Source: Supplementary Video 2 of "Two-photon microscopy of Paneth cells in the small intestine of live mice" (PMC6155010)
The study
The authors test whether moxifloxacin, a fluorescent antibiotic that labels cells without clear specificity, can be used with two-photon microscopy to image the small intestine of living mice, with particular interest in Paneth cells, the granule-containing cells at the base of intestinal crypts.

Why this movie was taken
It is part of the basic description of the method, viewing the intact intestine from its outer (serosal) side. The mouse is an anaesthetised wild-type C57BL/6 raised specific-pathogen-free; a loop of jejunum is held under a coverslip and moxifloxacin is applied to its surface about 10 min before imaging. Single panel. Both colours are moxifloxacin emission, split by wavelength: green 300-495 nm, red 495-680 nm. This is a depth series, not a time-lapse: successive frames are optical planes 2 µm apart, starting at the serosal side. Field 300 × 300 µm (512 × 512 pixels); acquired at 0.78 frames/s, played at 5 frames/s. No scale bar or clock is printed.

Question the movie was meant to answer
What tissue structures can be seen at different depths from the serosa with this label, and how does the signal vary among them?

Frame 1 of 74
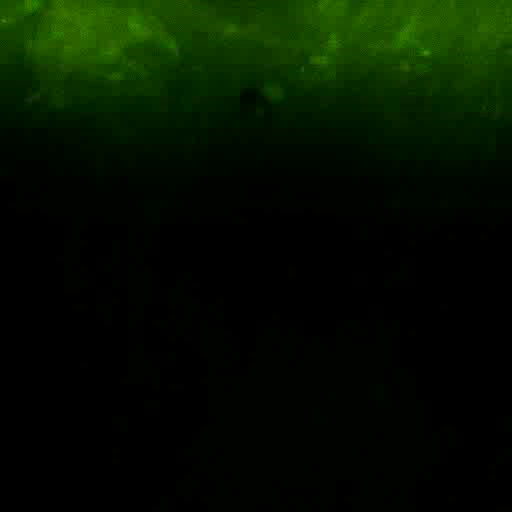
The jejunal wall is a stack of working layers, and this series enters from the outside. In the mouse, a thin mesothelium (the serosa) covers longitudinal and then circular smooth muscle, with the myenteric plexus between them driving peristalsis. Beneath lie a thin, vascular submucosa and then the mucosa, where crypt bases come before villi. At each crypt base, Paneth cells sit among stem cells, storing antimicrobial proteins in granules and supplying niche signals. Moxifloxacin enters many cell types, so it should report where the drug accumulates rather than cell identity, and depth, shape and arrangement must identify the cells. The question is which layers it reveals, and whether granule-rich cells stand out; each later frame is 2 µm deeper, not later in time.

Here the scan seems to begin within the wall and then lose it. Moxifloxacin signal, mostly in the shorter-wavelength band, fills the first scan lines and fades line by line across the whole width within about half a second. A curved or tilted loop could also leave a strip, but a fade this closely matched to the scan suggests that wall and focal plane moved apart, through tissue motion or refocusing. The dark area is therefore probably outside the tissue, not unlabelled cells. Hazy patches and small bright spots in the strip are probably cells of the outer wall, but no muscle fibres or crypts can be resolved yet.

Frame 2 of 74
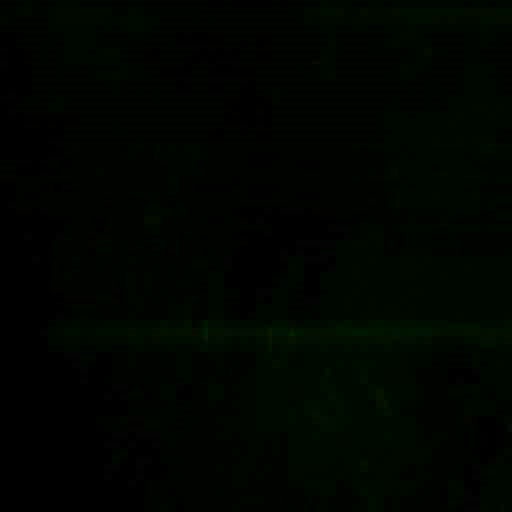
The focal plane now lies just outside the gut wall for most of this scan, so the loss of signal reports the position of a living, moving loop rather than unlabelled tissue. The labelled strip of frame 1 has almost disappeared. Only faint haze is left, with a narrow, straight band across the middle of the field and a much weaker one in the first scan lines, about 0.8 s earlier.

The main band holds a few small moxifloxacin-bright spots and stops short of one side, as tissue might if it entered the plane for a few scan lines, under a tenth of a second of a 1.3 s frame. Breathing is the likeliest mover, with peristalsis or the pulse as alternatives; a brief scanner fault cannot be excluded. Brief entry of the wall into the plane also fits a plane lying only a short distance above it, so the wall should fill the field within a few more steps. No cell type or wall layer can be identified here.

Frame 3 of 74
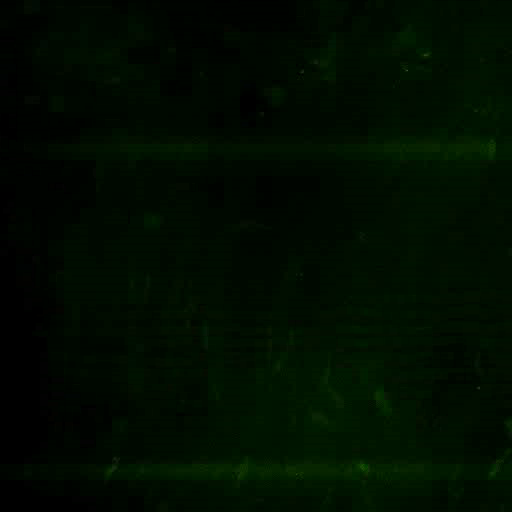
The loop now looks as if it is breathing with the animal. Two bands of stronger moxifloxacin signal cross this scan about 0.63 of a frame apart, and the interval from the main band in frame 2 to the first one here is nearly the same. At 1.3 s per frame that is roughly one event every 0.8 s, about 75 per minute, which fits an anaesthetised mouse's breathing and is far slower than its usual heartbeat. This regularity also makes an isolated scanner fault unlikely.

The tissue probably rises into focus for under a tenth of a second, then returns. Several streaks that frame 2's band caught reappear faintly here at nearly the same positions, outside any band, so the plane that lay just outside the wall in frame 2 is probably now reaching its resting surface. The slender streaks and oblong patches may be serosal or connective-tissue cells, or the first muscle fibres, but none is identifiable.

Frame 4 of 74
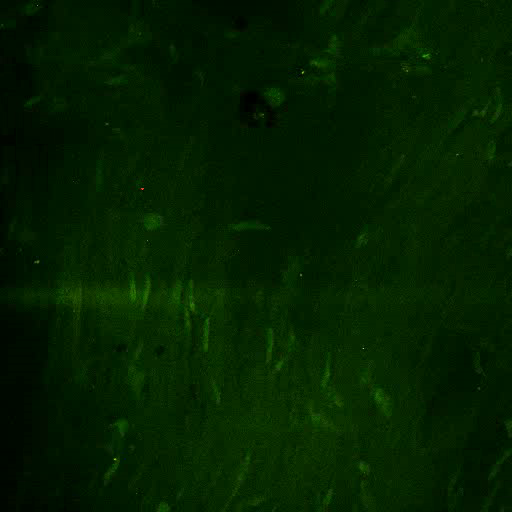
The focal plane has now settled into the outermost gut wall: moxifloxacin-labelled structures appear across most of the field, many where frame 3 showed only traces, so these are the same cells coming into focus rather than fresh drug uptake. Many are slender bodies about 15-20 µm long and a few micrometres wide, running roughly parallel over faint striations. That alignment suggests the first longitudinal smooth muscle, although fibroblast-like cells of the serosa would look similar. Rounder patches near 10 µm and a few bodies lying across the grain are probably mesothelial or immune cells. Small dark gaps exclude the label, for reasons I cannot tell.

Breathing continues on schedule. The single band arrives about 0.66 of a frame after the last, close to the earlier 0.63. It extends signal into the otherwise dark side margin, so the wall there probably still lies just below the plane and is briefly lifted into it, which supports a sloping surface.

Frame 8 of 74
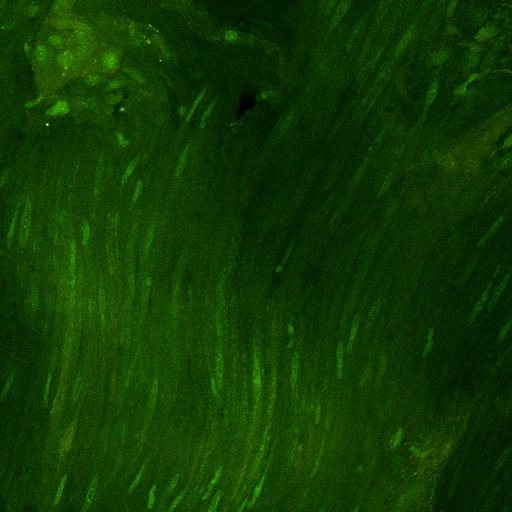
The plane is now passing through smooth muscle, probably the longitudinal layer that shortens the gut. Fine moxifloxacin-labelled striations run in one gently curving grain, with spindle-shaped bodies aligned along them. As smooth muscle cells are usually far longer than these bodies, I would now call the bodies elongated nuclei lying within the fibres, rather than whole slender cells as frame 4 implied. The rounded and cross-grain bodies seen there fade over these 8 µm, supporting a mesothelial or other superficial origin.

Beside the muscle, an angular patch about 55 µm across has sharpened, containing rounded bodies of 8-12 µm in a diffuse, relatively long-wavelength-rich matrix. It resembles a small ganglion, with neuronal and glial cell bodies or nuclei in neuropil, though an immune-cell cluster is possible. It already showed as haze among the outermost fibres, which is shallower than the myenteric plexus should lie, so it may sit at the outer face of the muscle. Tinted patches just emerging at two other margins are better candidates for the plexus. Seeing muscle and probable plexus together fits a thin, sloping wall.

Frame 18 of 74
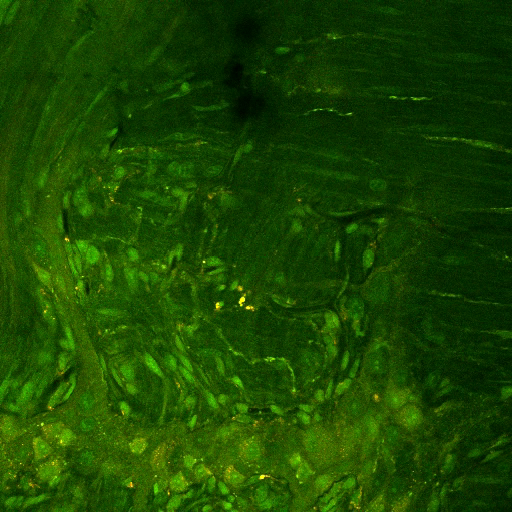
The plane has descended 20 µm to the gut's motor control layer, the myenteric plexus, and on the deeper-cut side into circular muscle. The marginal tinted patches of frame 8 expand and join into a mesh about 160 µm across: a broad ganglionated band, where large rounded cells, probably neurons with glia, sit in long-wavelength-rich neuropil, linked to narrower, nearly cell-free strands that are probably nerve bundles. This wiring coordinates the two muscles. Beyond it, striations run nearly perpendicular to the longitudinal grain, and thin beaded processes along them are probably varicose nerve fibres; longitudinal fibres persist on the opposite side, confirming the slope.

Inside the mesh, crowded spindle and oval bodies may be interstitial cells of Cajal, glia or resident macrophages, and a branching, label-free channel flanked by elongated nuclei is probably a capillary. The brightest granules could be lysosomal drug accumulation or lipofuscin.

The angular patch of frame 8 gave way to longitudinal-type fibres, which supports a position outside the muscle rather than in this plexus.

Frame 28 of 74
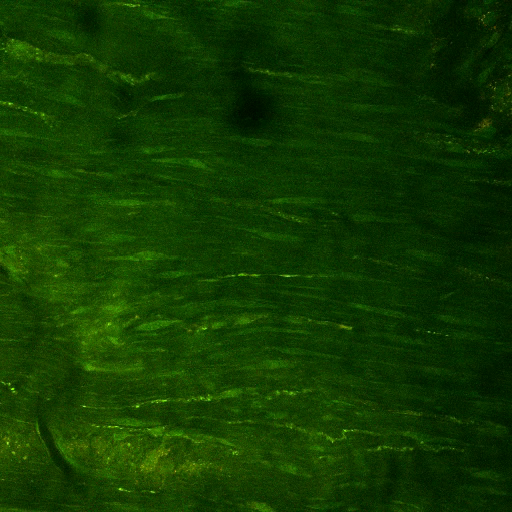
The plane now lies in the circular muscle, the layer that narrows the gut, after 20 µm of descent through the plexus. The longitudinal fibres are gone, and one nearly uniform, perpendicular grain fills most of the field. The crowded cells inside the mesh, and the brightest granules, vanished within about 10 µm, so they belong to the thin space between the muscles. The ganglion reached deeper: angular cells with pale round nuclei and granular, long-wavelength-rich cytoplasm stayed visible for some 16 µm, strengthening their reading as neurons, before fading to haze here.

Beaded processes, some about 100 µm long, run with the muscle cells and are probably motor axons or intramuscular interstitial cells. A curved, label-free channel about 7 µm wide beside the ganglion is probably a capillary, its blood largely excluding drug applied from outside.

At the corner farthest from the former longitudinal fibres, a darker, granular tissue interrupts the muscle, perhaps the first submucosa, as the slope predicts.

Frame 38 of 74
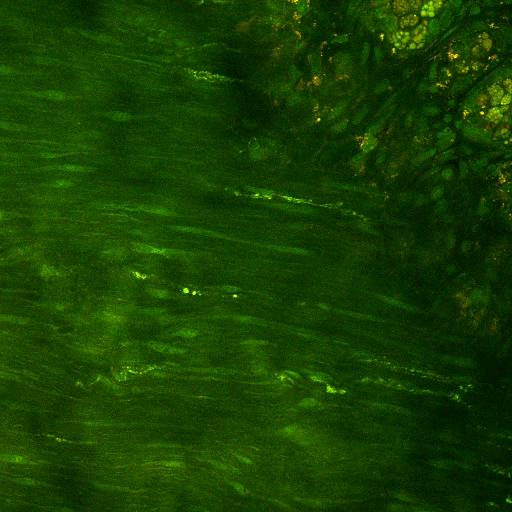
The plane has now crossed the submucosa at the deep-cut corner and entered the first crypt bases, the site of the gut's antimicrobial store. Rounded bodies a few micrometres wide pack into clusters about 25-30 µm across, bright in both moxifloxacin bands. Their size, crowding and depth fit Paneth granules; goblet cell mucus is the main alternative. Rounded granules first appeared about 8 µm below frame 28. One cluster lies directly under specks seen there, so part of that granular tissue was already crypt base and the submucosa must be very thin. The clusters hold their positions for another 10 µm or so, as upright granule-filled cells should.

Around them, oval and elongated cells 10-15 µm long lie in darker stroma, probably fibroblasts and immune cells, with scattered long-wavelength-rich granules that may be lysosomes of macrophages. Thin dark curved lines may be capillaries or collagen.

Circular muscle still fills the rest, ending obliquely as the slope predicts. The ganglion's haze and the capillary have gone, but beaded processes continue, each crossing only a few planes; those nearest the submucosa may belong to the deep muscular plexus.

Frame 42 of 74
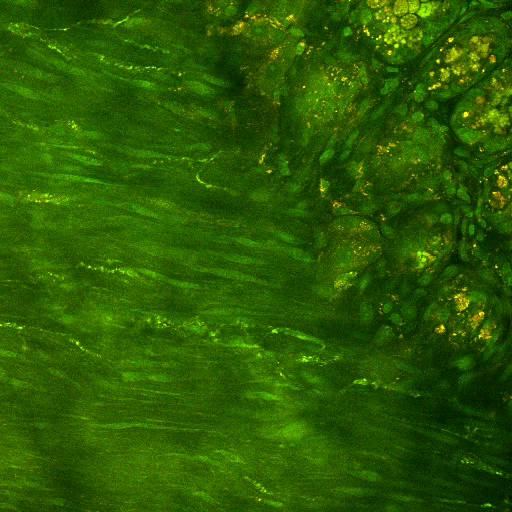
The plane now cuts a field of crypts, where the epithelium renews itself and guards its stem cells. Around the granule clusters of frame 38, smooth-edged profiles about 35-45 µm across have emerged, separated by stroma. In one, paler, nearly granule-free cytoplasm rims the cluster, as expected if Paneth cells keep granules toward the lumen and nuclei at the base. Crypts nearer the muscle appear first as haze with fine long-wavelength-rich specks; in one, larger granules then show within a few micrometres, again basal cytoplasm before stored granules. The largest outlined bodies, about 9 µm across, seem too big for single Paneth granules and may be granule-packed cell profiles or goblet mucus.

Where a beaded process in muscle ended 8 µm above, a finely speckled body about 30 µm across has appeared, divided by a cleft, with a pale round nucleus in its larger part. It is probably a pair of submucosal neurons, placed between muscle and crypts, rather than a crypt base. Oval cells file between dark parallel lines, perhaps along a capillary. Muscle and mucosa brighten together, more likely from excitation or detection settings than drug uptake.

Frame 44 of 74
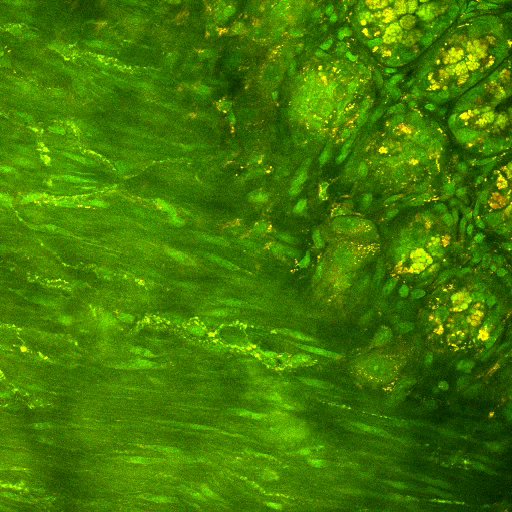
Deeper cuts now pass from the bases of more crypts into their granule stores, supporting the Paneth reading. In the crypt that showed only a few granules, these become a compact cluster about 15-20 µm across within 4 µm of depth, and the crypt above it gains several larger clumps. In one mature cluster, thin dark lines divide the granules into groups, as expected if wedge-shaped Paneth cells crowd around the lumen.

Submucosal nerve cells probably lie between these crypts and the muscle. A body about 30 by 20 µm emerges beside the muscle, with fine long-wavelength-rich specks around a pale round nucleus that holds one bright central dot, like a neuron with its nucleolus. The divided body of frame 42 now shows the same features on both sides of its cleft, so it is probably two such cells.

In the circular muscle, beaded processes join into a granular mesh about 100 µm long, enclosing label-poor gaps. Its nearness to the mucosa favours the deep muscular plexus, where nerves meet interstitial cells (PMC5889480), though a submucosal nerve strand is possible.

All layers brighten again, so intensity alone shows no added drug uptake.

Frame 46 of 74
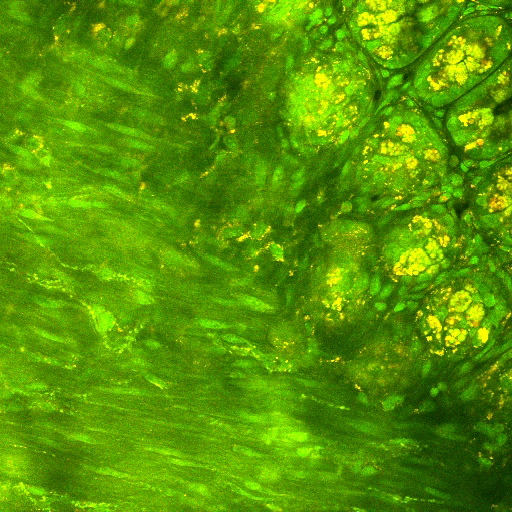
More crypts reach their Paneth granule stores over these 4 µm. The crypt beside the divided body, compact at frame 44, now holds rounded granules in two joined groups spanning about 30 µm, probably several Paneth cells around one lumen. Two crypts farther from the muscle also gain larger clumps. The divided body loses its nuclei and blurs, while granules appear beneath one end of it, as expected if a crypt base is emerging just under submucosal neurons. The neuron-like cell beside the muscle likewise dissolves into speckled haze.

The beaded mesh in the muscle mostly disappears, showing a thin sheet lying nearly in the plane. Nearby, a bright cell about 12-15 µm across with granular processes emerges, perhaps an interstitial cell, macrophage or glial cell. Long-wavelength-rich granules rim cells between muscle and crypts, suggesting macrophage lysosomes. The overall brightening is shared by all layers.

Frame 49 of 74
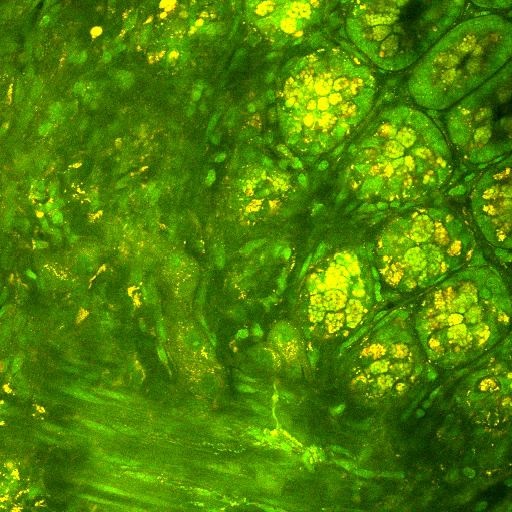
As the plane descends 6 µm, it leaves much of the circular muscle for submucosa. The muscle's inner face must lie almost parallel to the plane here, as the grain retreats about 100 µm sideways.

Individual Paneth cells are now recognisable. The crypt nearest the muscle, which has replaced the divided body, fills with tightly packed granules a few micrometres wide, divided by dark lines into rounded or wedge-shaped groups, and a neighbouring crypt shows similar rosettes. Two more clusters emerge toward the muscle, one directly beneath the neuron-like cell of frame 44, so nerve cells here lie within a few micrometres of crypt bases. In the deepest-cut oval crypt, dimmer granules ring a small dark centre, probably the lumen, with a granule-poor rim outside, supporting apical storage.

Between muscle and crypts, speckled, long-wavelength-rich bodies form a chain about 60 µm long, one with a pale round nucleus: probably a submucosal ganglion, with the same features as the earlier neuron-like cells. A bright process leaves the muscle toward a similar body and may be a connecting nerve.

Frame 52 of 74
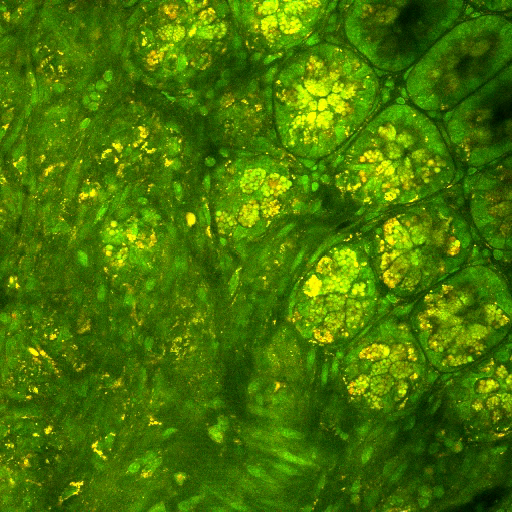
Paneth cells now show how they package their product: dark lines outline compartments about 10-13 µm across, each packed with granules roughly 2 µm wide. This favours granule-filled cell profiles over single goblet mucus masses for many of the large bodies in frame 42. Neighbouring cells differ in moxifloxacin intensity and in the long-wavelength share, perhaps reflecting granule maturity or chemistry, though local drug access could contribute.

These 6 µm also bring in more crypts. One above the former ganglion resolves into granule rosettes, another fills beside it, and a third cluster begins among stromal cells. In the crypt nearest the muscle, a granule-poor rim becomes clearer. Farther from the muscle, granules dim and dark centres widen while the rim persists, probably as the plane nears the lumen and leaves the Paneth zone; shadowing by overlying granules could add to this.

Circular muscle shrinks to a patch, the bright process disappears, and the putative submucosal ganglion mostly fades, consistent with a thin layer.

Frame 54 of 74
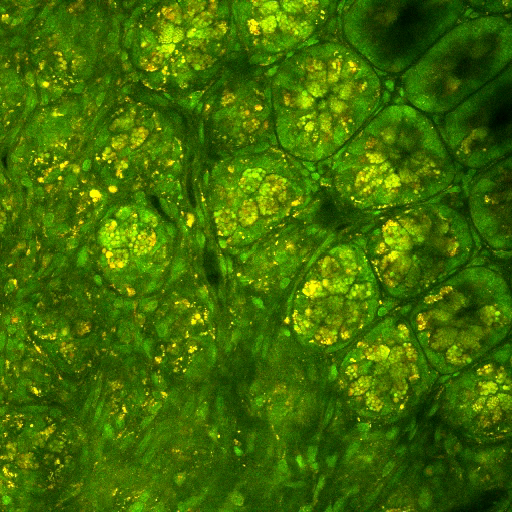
The plane now reaches the point where Paneth cells meet the crypt lumen. In the crypt that held the brightest central granules, those granules dim over 4 µm and the rest form wedges converging on a dark spot a few micrometres wide. They probably lay just beneath the lumen floor, where stored antimicrobials would be poised for release. A neighbouring crypt develops a darker centre as its granules fade on one side, so its axis is probably tilted. Rim cytoplasm changes little in both, making a general loss of signal unlikely.

Toward the former muscle, crypts are still at an earlier level. One gathers scattered granules into a rounded cluster about 35 µm across within a clear outline; the crypt above gains granule packets, and another emerges at the far margin. Label-poor channels about 5-8 µm wide sharpen between these crypts, probably mucosal capillaries or lymphatics. The last distinct circular muscle bundle fades into stroma with small oval cells.

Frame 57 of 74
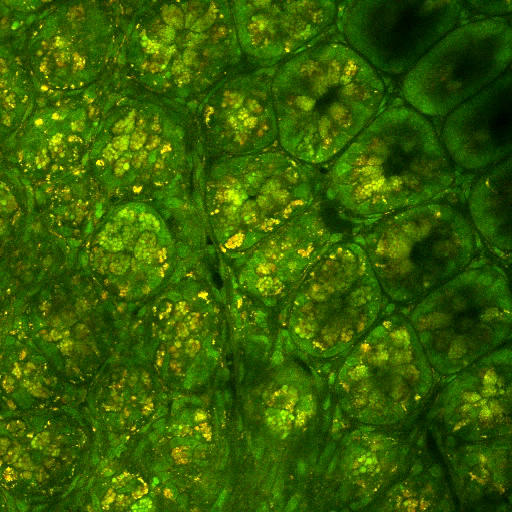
The crypt lumen now opens, with Paneth cells arranged around it to discharge inward. Over 6 µm, the dark spot where granule wedges converged widens into a slit about 15 µm long, ringed by petal-like granule tongues. Its tilted neighbour gains a sharp dark centre, with granules reaching its edge on one side. Another crypt shows its first pinpoint lumen where granule groups meet. The lumens hold no obvious moxifloxacin signal, so storage is visible but release is not.

On the former muscle side, a hazy patch becomes a granule cluster about 28 µm across, and several other areas of scattered specks resolve into outlined crypts. These crypt-base specks are a separate, deeper set from the granules around stromal cells in frame 46, which had gone within about 8-10 µm.

Coarse, long-wavelength-rich clumps up to 10 µm long line one crypt's basal edge, just inside its outline. Their position argues against mature secretory granules. Similar irregular clumps appear at crypt bases in this study's undrugged wild-type control, so natural autofluorescence, perhaps of lysosomes or lipofuscin, may contribute as well as drug. A label-poor gap between three crypts sharpens, probably a vessel.

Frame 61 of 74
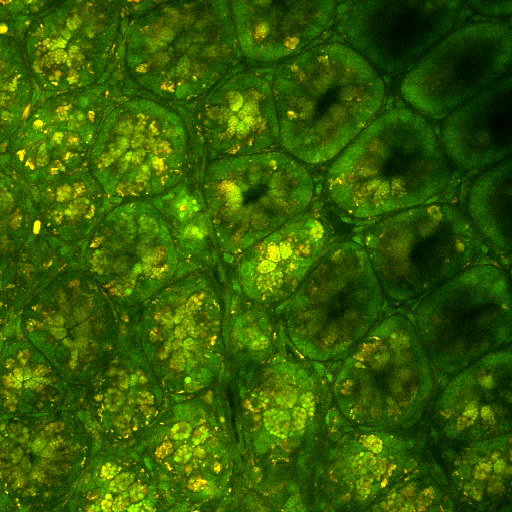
Paneth cells now line an open lumen in more crypts, so at this depth the granule store gives way to its outlet. In the crypt whose lumen was a pinpoint, a slit about 15 µm long opens over 8 µm. One bright Paneth cell abuts it, with relatively more long-wavelength signal toward its base and less toward the lumen, perhaps reflecting granule chemistry or maturity.

The coarse clumps along this crypt's basal edge fade in sequence, the last within about 6-8 µm. They stay on the epithelial side of the crypt's dark outline throughout, which favours basal, lysosome-rich epithelial cells over stromal macrophages, though an immune cell within the epithelium is possible.

Next to it, a crypt's scattered granules become tightly packed, sharply divided Paneth compartments, while another small crypt base emerges below. Beside the vessel, a new group of short-wavelength-rich bodies 3-4 µm wide appears, perhaps another base or a granular stromal cell. Farther from the former muscle, granules dim while rim cytoplasm persists, continuing the exit from the Paneth zone.

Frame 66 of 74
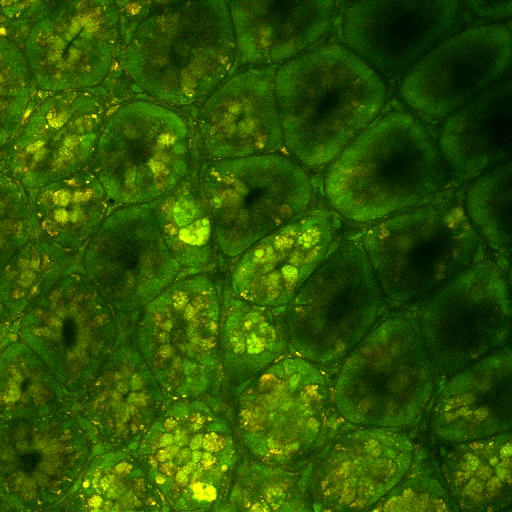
More Paneth cells now reach their outlets, and this zone of crypt lumens has advanced toward the former muscle side as the slope predicts. Over 10 µm, one crypt's point of converging wedges opens into an oval lumen about 17 µm long, and two near the field margin open too. Farther from the muscle, granule packs shrink or vanish while epithelial rims persist, so the plane there is probably passing above the Paneth zone. The bright cell beside the slit lumen fades as well, so its store is only a few planes deep.

Among shallower crypts, the tightly packed one gains a small dark centre between its compartments, and the small base below fills with granules.

The uncertain short-wavelength-rich group from frame 61 resolves into two sharply bounded, granule-packed cells within an outlined rim. This favours a small crypt base over a stromal cell. The cells are probably Paneth, but their coarse contents and unusual brightness leave goblet cells possible.

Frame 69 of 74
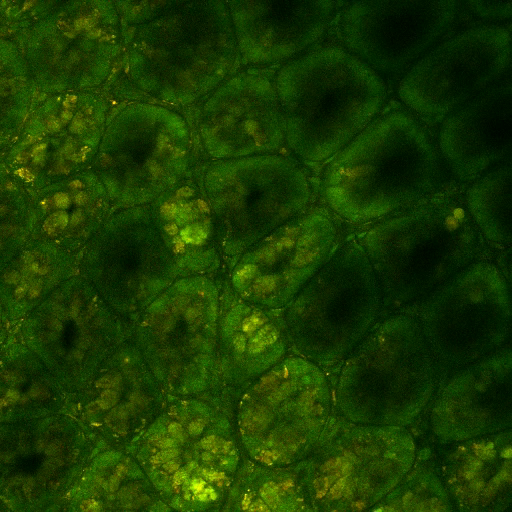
Two more crypts open onto their lumens over these 6 µm. In the tightly packed one, sharply divided Paneth compartments blur and a dark centre about 10 µm across opens between them; in the oval crypt nearby, bright granule packets fade as a dark cleft widens. The small crypt below is still within its store, where thin dark lines now separate several Paneth wedges. Toward the former muscle, another crypt shows rounded granule masses around a pinpoint lumen.

The uncertain bright pair becomes part of a granule-packed cluster about 28 by 38 µm, ringed by more long-wavelength-rich packets. This strengthens the crypt-base reading and suggests neighbouring Paneth cells differ in contents, though goblet cells remain possible.

Farther out, two rounded bodies 6-7 µm across sharpen at the edge of a granule-poor crypt, perhaps goblet cells or a granular immune cell. The slit lumen near the former muscle blurs away, probably because it tilts or narrows. Signal also falls across the whole field, including rims and stroma, so dimming alone cannot show granule loss.

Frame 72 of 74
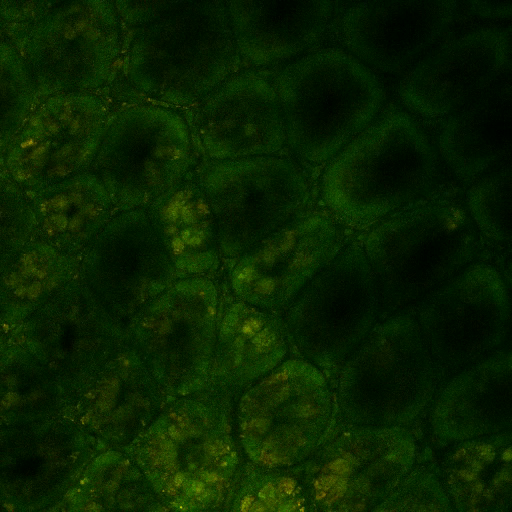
The last large crypts toward the former muscle side now reach the upper part of their Paneth stores. In the crypt with the most tightly packed granule wedges, the wedges draw apart around a dim oval centre about 15 µm across, and its brightest cell dwindles to scattered packets. In the round crypt beside it, a dark cleft opens between long-wavelength-rich granule groups while the coarse clumps at its basal edge fade, as at an earlier crypt. Both centres are probably lumens just being entered.

The uncertain bright cluster breaks into smaller, rounded packets resembling neighbouring Paneth compartments, further weakening the goblet reading. The two rounded bodies at the granule-poor crypt's edge shrink to fine specks within 6 µm, so they belong to a small granular cell or pair, of unknown type.

Rims, stroma and granules all dim together, probably too steeply for scattering over 6 µm, so reduced excitation or detection is likelier than lost drug or granule release.

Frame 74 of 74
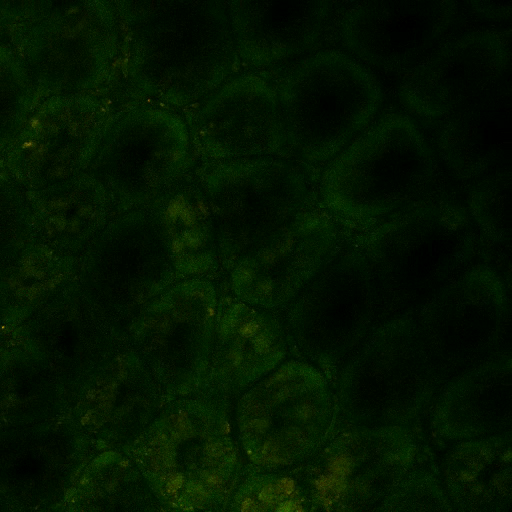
The last crypts still within their Paneth stores begin to show their outlets over these final 4 µm. In the small crypt between the oval and round ones, a dark spot about 5 µm wide appears among the granule wedges, probably the first of its lumen, and a similar slit appears in a cluster near the former muscle. The uncertain bright cluster separates into two blurred groups around a darker gap, now looking much like its Paneth neighbours, though its identity remains unproven. The neighbouring crypt's oval centre gains a sharper edge, supporting a lumen. Rims and stroma dim with the granules, so the fading still cannot be read as secretion.

Across about 146 µm, moxifloxacin revealed muscle, probable plexus and crypts, brightest in Paneth-like granule stores. On the deepest-cut side only granule-poor rims around dark centres remain, fitting crypt above the Paneth zone, although shadowing may enlarge those centres. Villi were not reached.

